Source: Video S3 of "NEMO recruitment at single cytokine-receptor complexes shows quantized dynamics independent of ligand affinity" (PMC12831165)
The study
The authors stimulate human cells with IL-1β from several mammalian species, which are predicted to bind the human IL-1 receptor with different affinities, and use imaging and models to ask how affinity affects signalling at single receptor complexes.

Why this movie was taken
It illustrates rapid imaging with single-particle tracking in a single cell. The cells express EGFP-NEMO from the endogenous gene; NEMO is part of the IKK complex, and bright EGFP spots are read as NEMO gathered at receptor-associated assemblies. Both panels appear to show the same field in greyscale; the right panel carries coloured lines, apparently the computed tracks of individual spots. Cells were stimulated with IL-1β immediately before imaging. The printed clock runs from 0 to 890 s, about 10 s per frame. The cell line (probably U2OS, possibly A549), the IL-1β species and the dose are not stated for this file, and no scale bar is visible in the frames.

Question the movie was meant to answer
How do individual EGFP-NEMO spots behave over time after IL-1β is added, and can each one be followed?

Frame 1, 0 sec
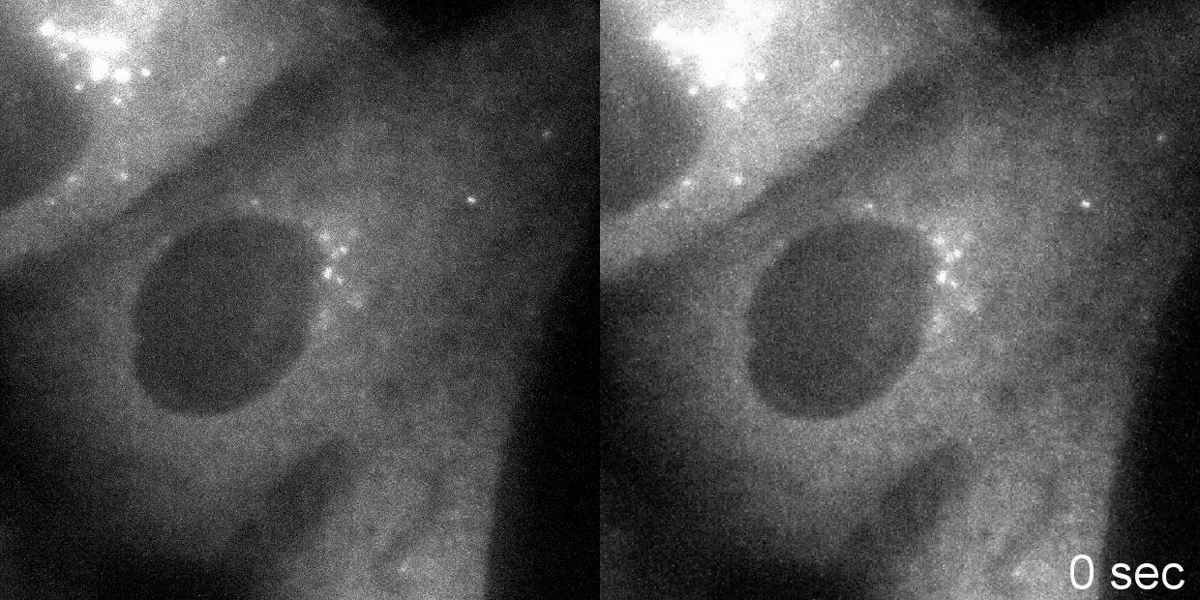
These human cells carry EGFP on NEMO, the regulatory, ubiquitin-binding subunit of the IKK complex, expressed from its own gene. In work on this pathway, IL-1β binds IL-1R1, which pairs with its co-receptor IL-1RAP and nucleates MyD88, IRAKs and TRAF6. Ubiquitin chains, K63-linked and linear, then build up on this scaffold and NEMO binds them, concentrating many IKK complexes at one receptor site. There IKK is activated and goes on to phosphorylate IκB, freeing NF-κB to enter the nucleus. A spot therefore reports one receptor-associated assembly, and its brightness roughly how much NEMO it holds. The experiment asks when each assembly forms, how far it grows and how long it lasts, with ligand affinity as the wider question.

At 0 s the central cell looks essentially unresponsive: NEMO is spread through the cytoplasm and largely kept out of the nucleus, which appears as a dark oval. The granules clustered beside that nucleus, and the larger mass in the brighter neighbouring cell, are already present, so they are probably autofluorescent lysosomes or pre-existing NEMO accumulations rather than new receptor complexes. One or two isolated spots in the outer cytoplasm are ambiguous; they could be basal or very early assemblies.

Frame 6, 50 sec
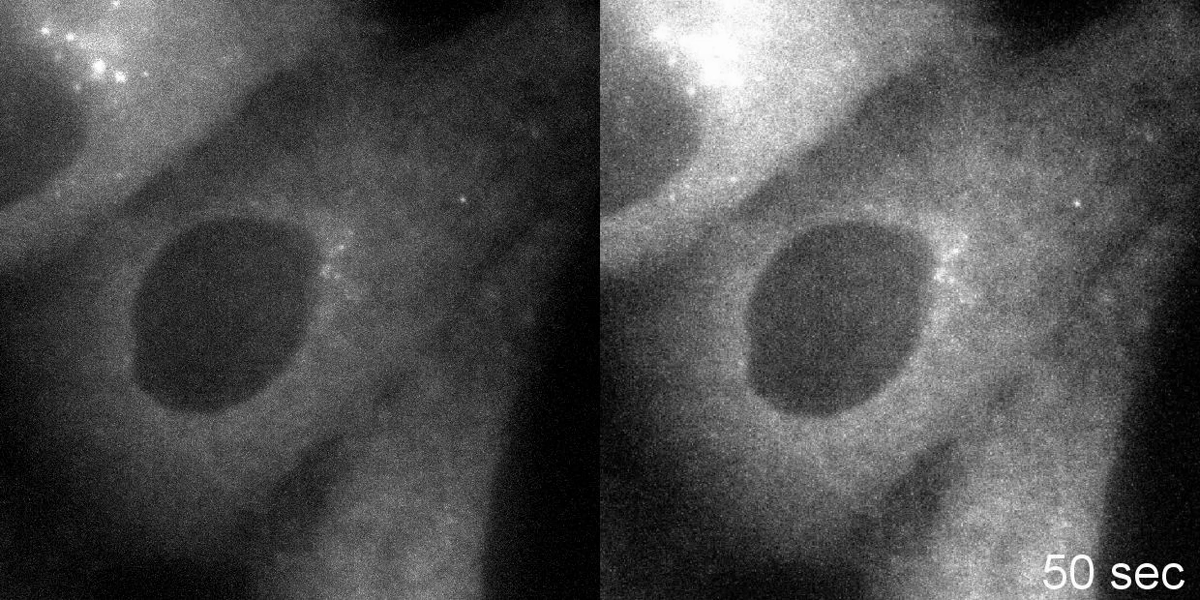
The cell is still in the lag before IKK recruitment. Over these 50 s no convincing new NEMO spots form, NEMO stays diffuse and out of the nucleus, and no tracks are drawn. Ligand may already be engaging receptors, but this reporter is blind to that step: MyD88, IRAKs and TRAF6 must first assemble and build enough ubiquitin chain to hold many NEMO molecules.

What does change is the pre-existing granules. Those beside the nucleus and in the neighbouring cell fade steadily from frame to frame, while the diffuse NEMO around them dims much less. The nuclear edge stays sharp, so focus drift alone is unlikely. Rapid bleaching of autofluorescent lysosomal material probably explains it, which weakens the alternative that they are NEMO accumulations. The isolated outer spot shifts only slightly and also dims, so it is probably more of this background than a growing receptor assembly, though a basal complex losing NEMO is not excluded.

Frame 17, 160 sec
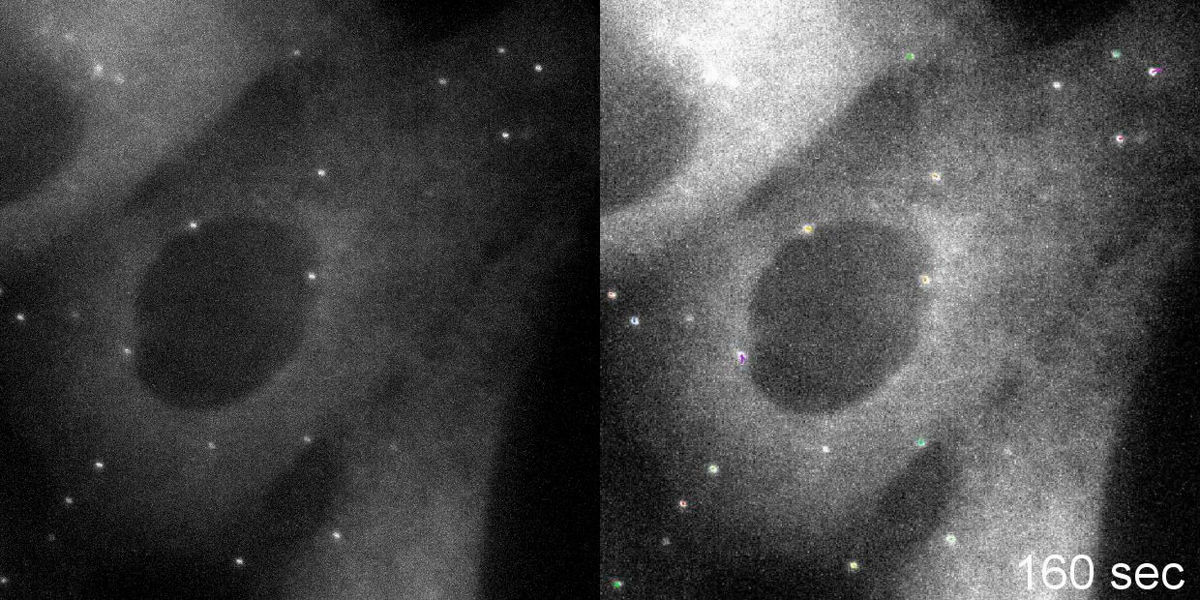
The cell has left the lag phase and is now recruiting NEMO to many separate sites. The first convincing new spot appears beside the left nuclear rim at 60-70 s, several more follow by 90-100 s, and just over 20 are present by 160 s, scattered from nuclear rim to periphery. Onsets are staggered although ligand was added once, so each receptor assembly seems to start on its own clock, probably set by chance ligand capture, co-receptor pairing and MyD88 nucleation.

Once started, an assembly fills quickly: the early spots typically reach half of their brightness within about 30 s and then level off more slowly, including the one on the upper nuclear rim. This fits ubiquitin chains lengthening and holding more NEMO. Most barely move, and the tracks stay compact, as expected for large membrane-anchored complexes; spots at the nuclear rim could lie on plasma membrane above or below it.

The older outer spot drifts inward by roughly a fifth of the nuclear diameter and has nearly faded by 160 s while new ones grow, and the perinuclear granules almost vanish, supporting their reading as background.

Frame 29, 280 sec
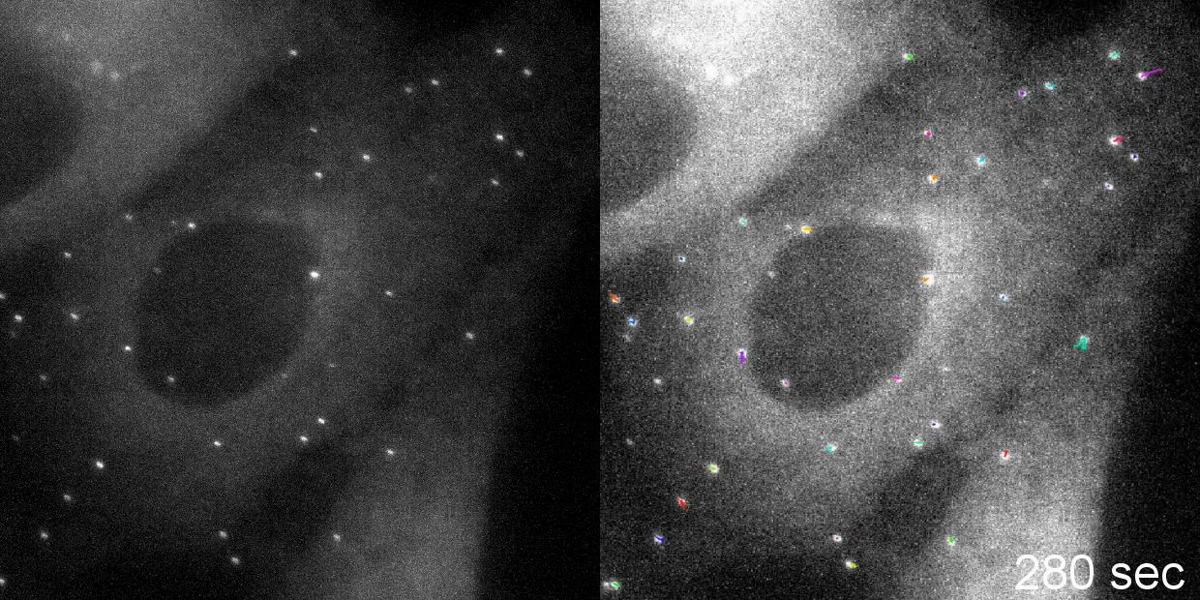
The cell is still starting new receptor assemblies while nearly all the early ones persist, so the NEMO spots accumulate, from just over 20 to nearly 40 over these 120 s. Staggered onsets continue without an obvious stop, so the pool of ligand-engaged receptors able to nucleate is probably not yet exhausted.

Established assemblies are also still filling. Most become slightly brighter although diffuse EGFP-NEMO fades by nearly a fifth, largely through bleaching, so they must still be gaining NEMO, which fits growing ubiquitin chains. The one on the right nuclear rim gains most visibly, brightening by about 40% over the interval. The upper-rim one fluctuates but ends as bright as it began, so there is no sign that it is losing NEMO. Faint spots seen at 160 s have also become clear.

Two new spots lie within the nuclear outline, one faint by 200 s and tracked by 240 s. Nuclear NEMO stays low, so they probably sit on membrane above or below the nucleus. Most assemblies remain nearly fixed; two toward the cell's outer side move more, one drifting steadily inward and one wandering, perhaps through membrane flow, endocytosis or cell-edge movement.

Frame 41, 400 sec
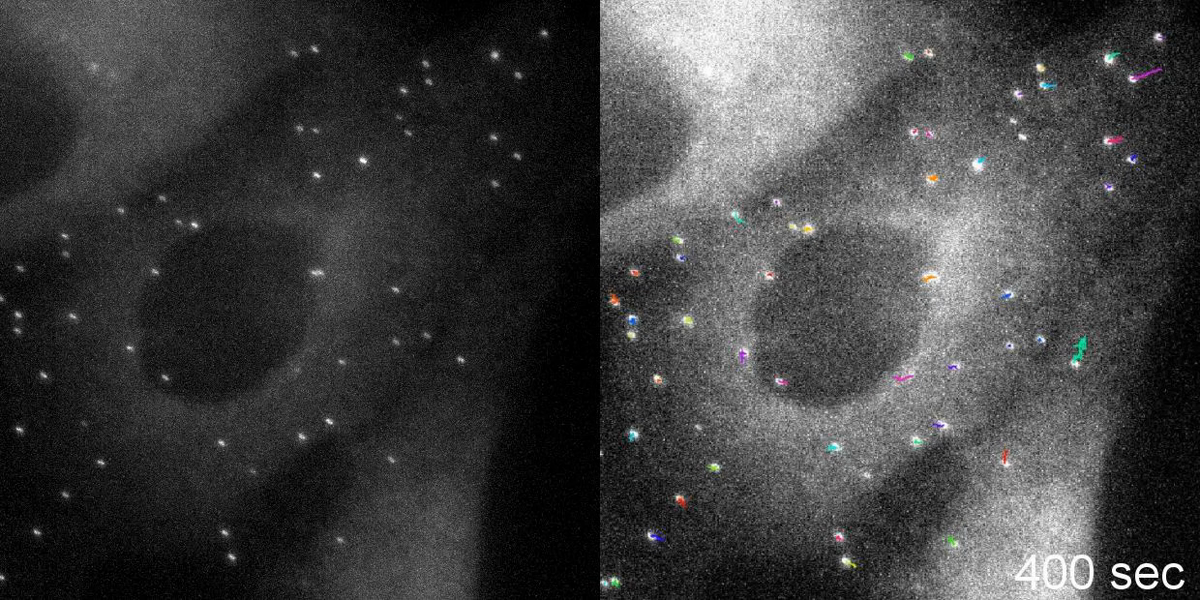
The cell keeps nucleating receptor assemblies at an unchanged pace: NEMO spots rise from nearly 40 to just over 50, about 15 more, as in the preceding 120 s. So far there is no sign that receptors ready to nucleate are running down. Almost no established spot is lost, so most assemblies hold NEMO for minutes.

Late starters appear one by one, including a close neighbour to an existing spot above the nucleus from about 300 s and a pair in the cytoplasm to its right by 380 s. A recently started assembly on the upper-left nuclear rim and one above the nucleus brighten strongly. Most older spots hold their brightness while diffuse EGFP-NEMO fades by a sixth, largely by bleaching, so they are probably still keeping or gaining NEMO. The early one low on the left nuclear rim begins to dim late in the interval, so each site seems to balance ubiquitin growth and loss separately. The bright right-rim spot looks elongated from about 350 s and clearly so at 400 s, possibly through movement but more probably because a second assembly lies beside it.

Several assemblies in the upper-right periphery creep inward together while others elsewhere move differently, which favours local membrane or cortical flow over whole-field drift.

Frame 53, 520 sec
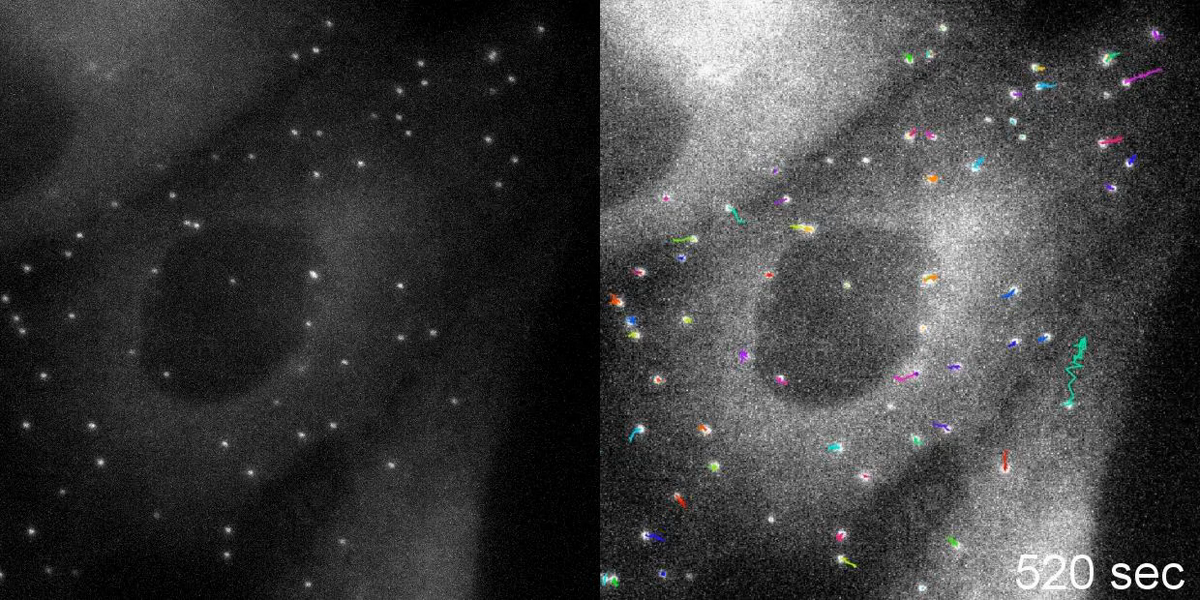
Receptor assemblies are still starting nearly nine minutes after IL-1β was added. NEMO spots rise from just over 50 to nearly 70, about 15 more, the same gain as in each of the two preceding intervals. A steady rate over six minutes fits rare, independent nucleation events drawn from a pool of receptors that is not yet depleted.

The late starters follow the same course as the early ones. One over the centre of the nucleus appears faintly at 450-460 s, brightens by 500 s and is tracked by 520 s; others arise on the right nuclear rim and above the nucleus. The long delay therefore probably lies in ligand capture or scaffold nucleation, with ubiquitin growth and NEMO binding following quickly.

Older assemblies mostly persist and dim no more than diffuse EGFP-NEMO, so bleaching is enough to explain most of their fading, including much of that in the upper-right cytoplasm. The early one low on the left nuclear rim is different: it loses about half its brightness, well beyond bleaching, probably as deubiquitinases trim its chains. The two upper-rim assemblies draw closer but stay distinct. The wandering outer one zigzags farther than the others, so it may sit on an endosome or moving membrane.

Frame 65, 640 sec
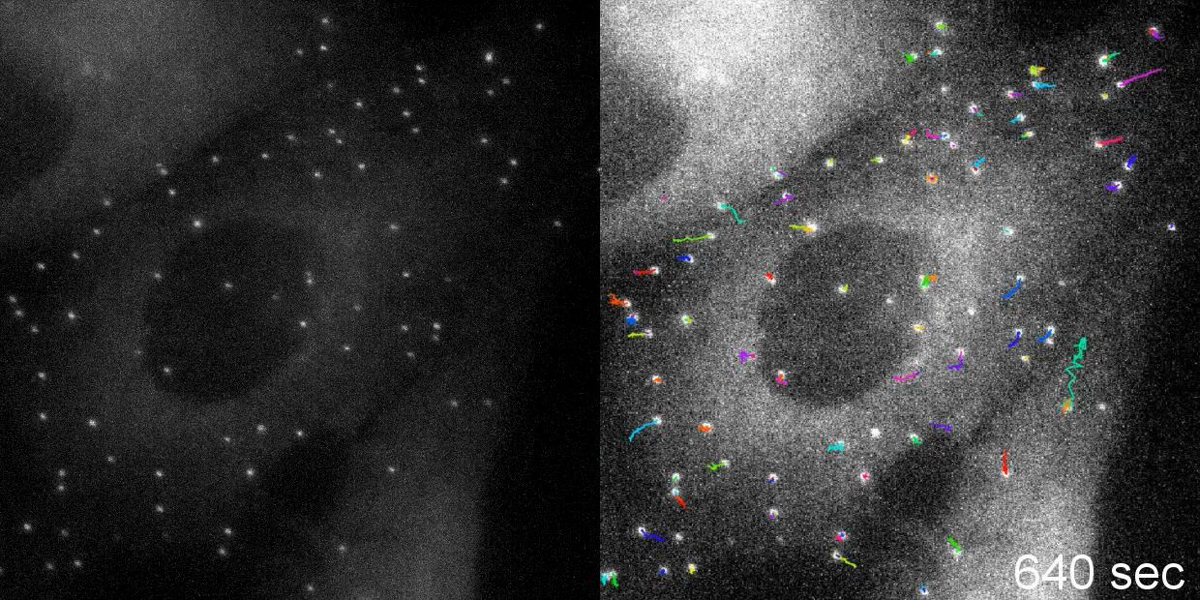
The cell is still founding receptor assemblies more than ten minutes after IL-1β: NEMO spots rise from nearly 70 to about 80. New ones include several at the lower left from about 540 s, and two by about 620 s, one over the nucleus and one at the far outer edge. Nucleation-ready receptors are therefore not yet exhausted.

Some assemblies now end or lose NEMO. The early one low on the left nuclear rim, already dimming, fades almost to background by about 590 s in place, probably as deubiquitinases strip its chains; neighbours along the rim stay sharp, so focus loss or bleaching alone is unlikely.

Neighbouring assemblies also meet and part. The upper-rim pair becomes one spot by 600 s, through fusion or approach below the resolution limit. The right-rim spot separates into two weaker ones, supporting the earlier suggestion of a second assembly.

Other assemblies abruptly come loose. Below the nucleus, two spots that had kept their places, one for over five minutes, leave them at about 550 s, and a single bright spot then passes a stationary neighbour and shifts widely between frames, untracked. A complex released from a fixed site onto a mobile membrane, perhaps an endosome, would do this, although its identity cannot be followed securely.

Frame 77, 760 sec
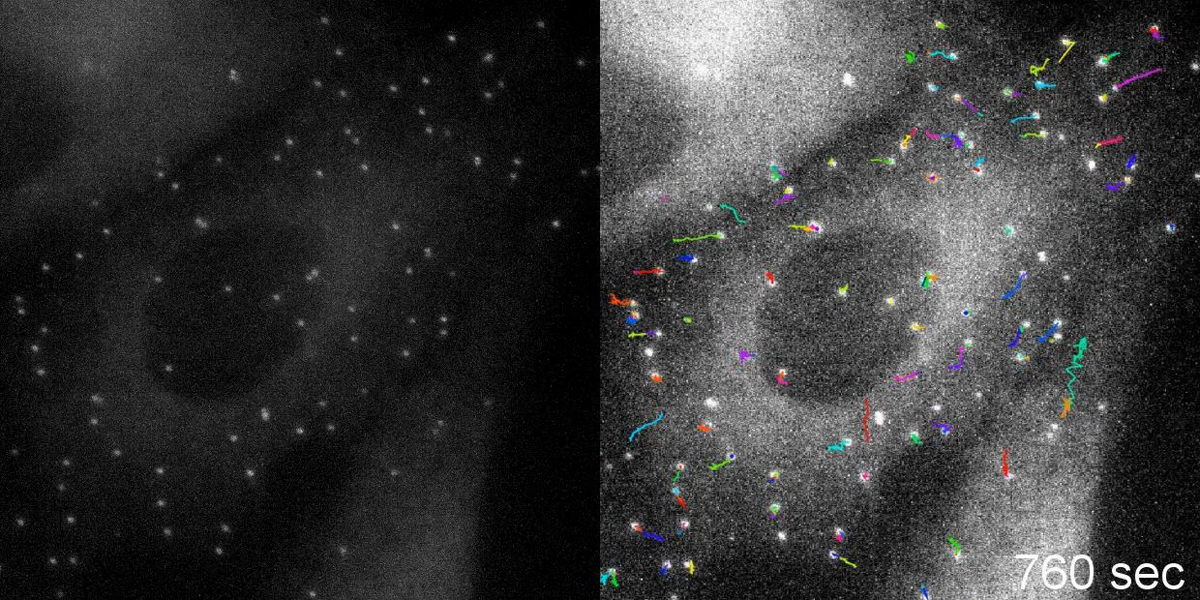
Several long-fixed receptor assemblies now break away from their sites and begin to travel, while the cell founds new ones at almost 13 minutes. A spot above the upper nuclear edge near the neighbouring cell, in place since about 120 s, moves off at 710 s and wanders over that cell's border. One left of the nucleus leaves at 720 s and moves outward. Others follow in the upper-right cytoplasm, one at about 650 s and one at 740 s, and probably one at the lower left at 760 s. Each had been nearly stationary for six to eleven minutes, then covers in 10 s about as much ground as in the previous minutes. Release of an anchored complex by endocytosis would explain such a switch, but no endosome marker confirms it. The mobile one below the nucleus keeps wandering, and a track drawn there no longer matches it.

NEMO spots rise from about 80 to just under 90. One over the right half of the nucleus, faint at 640 s, brightens and is tracked by 680 s; another in the cytoplasm to its right is separate by 700 s and grows. Older assemblies now dim more than the diffuse EGFP-NEMO does, so bleaching is no longer enough and many are probably losing NEMO.

The upper-rim spot looks elongated again, which favours close approach over the fusion suggested earlier.

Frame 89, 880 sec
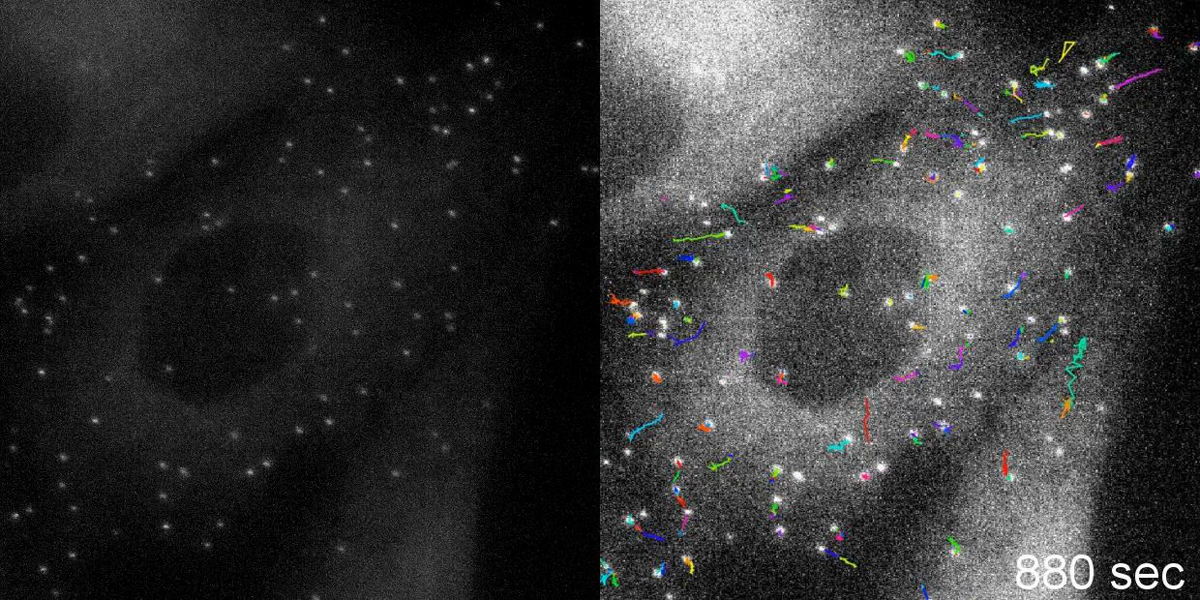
The cell is still founding receptor assemblies almost 15 minutes after IL-1β, and NEMO spots rise from just under 90 to about 100, with new ones in the cytoplasm above and to the right of the nucleus. Most older ones hold position but are dim, and over the last few minutes they have lost more signal than bleaching accounts for. More sites with less NEMO each means that the total NEMO held in spots is probably levelling off rather than still climbing. Nuclear NEMO stays low.

More fixed assemblies come loose: one at the lower left, in place since about 90 s, departs at 800 s, and others in the cytoplasm right of and above the nucleus follow within the next 30 s. The one released earlier left of the nucleus swings inward by 780 s, back outward within about 20 s, and inward again later, so it wanders rather than being carried steadily in one direction. On the right nuclear rim the pair parts, and one member creeps over the nuclear outline, where it gains a new track by 860 s although it is not a new assembly.

The wanderer below the nucleus reaches a stationary assembly by 800 s and overlaps it on and off until about 840 s; separate spots then reappear, which favours transient contact over fusion. Fixed assemblies can thus be followed for minutes, but encounters, large jumps and re-started tracks make mobile identities insecure.

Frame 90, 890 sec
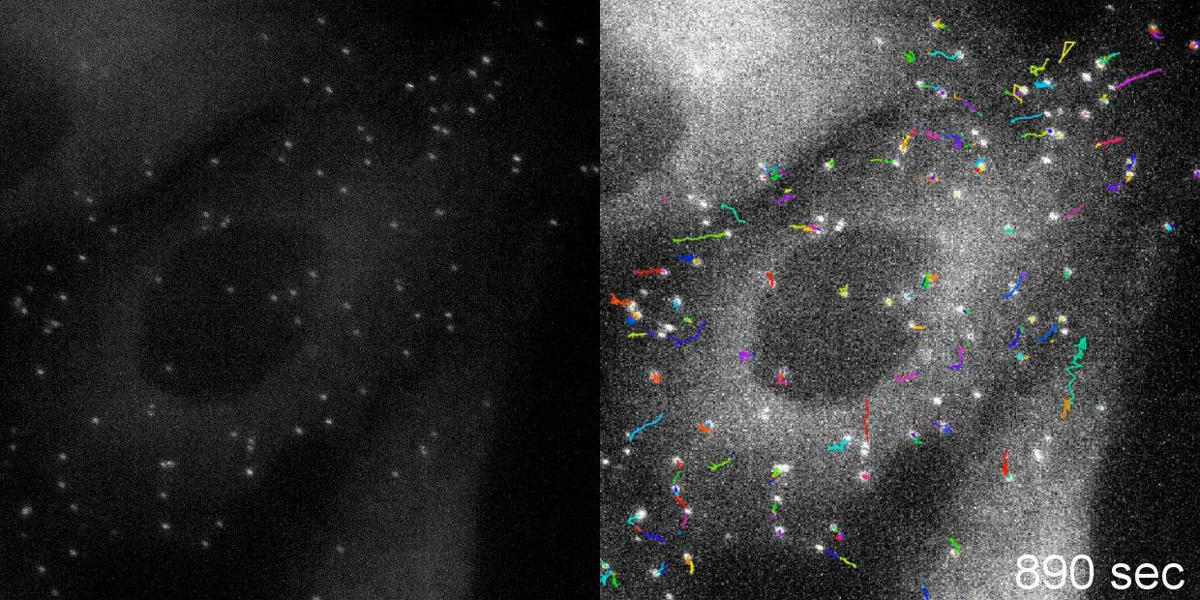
The cell ends the movie with its receptor assemblies largely intact: about 100 NEMO spots remain, with no clear net gain over these 10 s. Fixed assemblies over and around the nucleus keep their places, consistent with ubiquitin scaffolds that retain NEMO for minutes while anchored to membrane. One spot in the cytoplasm right of the nucleus, already present at 880 s, now receives a track, so this is not a new onset.

The mobile minority accounts for most of the change. The wanderer below the nucleus swings from beside a stationary assembly to above it, while another spot at the lower left closes on a fixed neighbour. A spot also appears just below the left nuclear rim, probably the mobile one that was farther left 10 s earlier. Some of these look doubled, whereas isolated fixed assemblies do not; movement during acquisition could produce this, so brief elongation or splitting need not mean two complexes.

Most fixed assemblies can therefore be followed individually, but mobile ones often cannot.

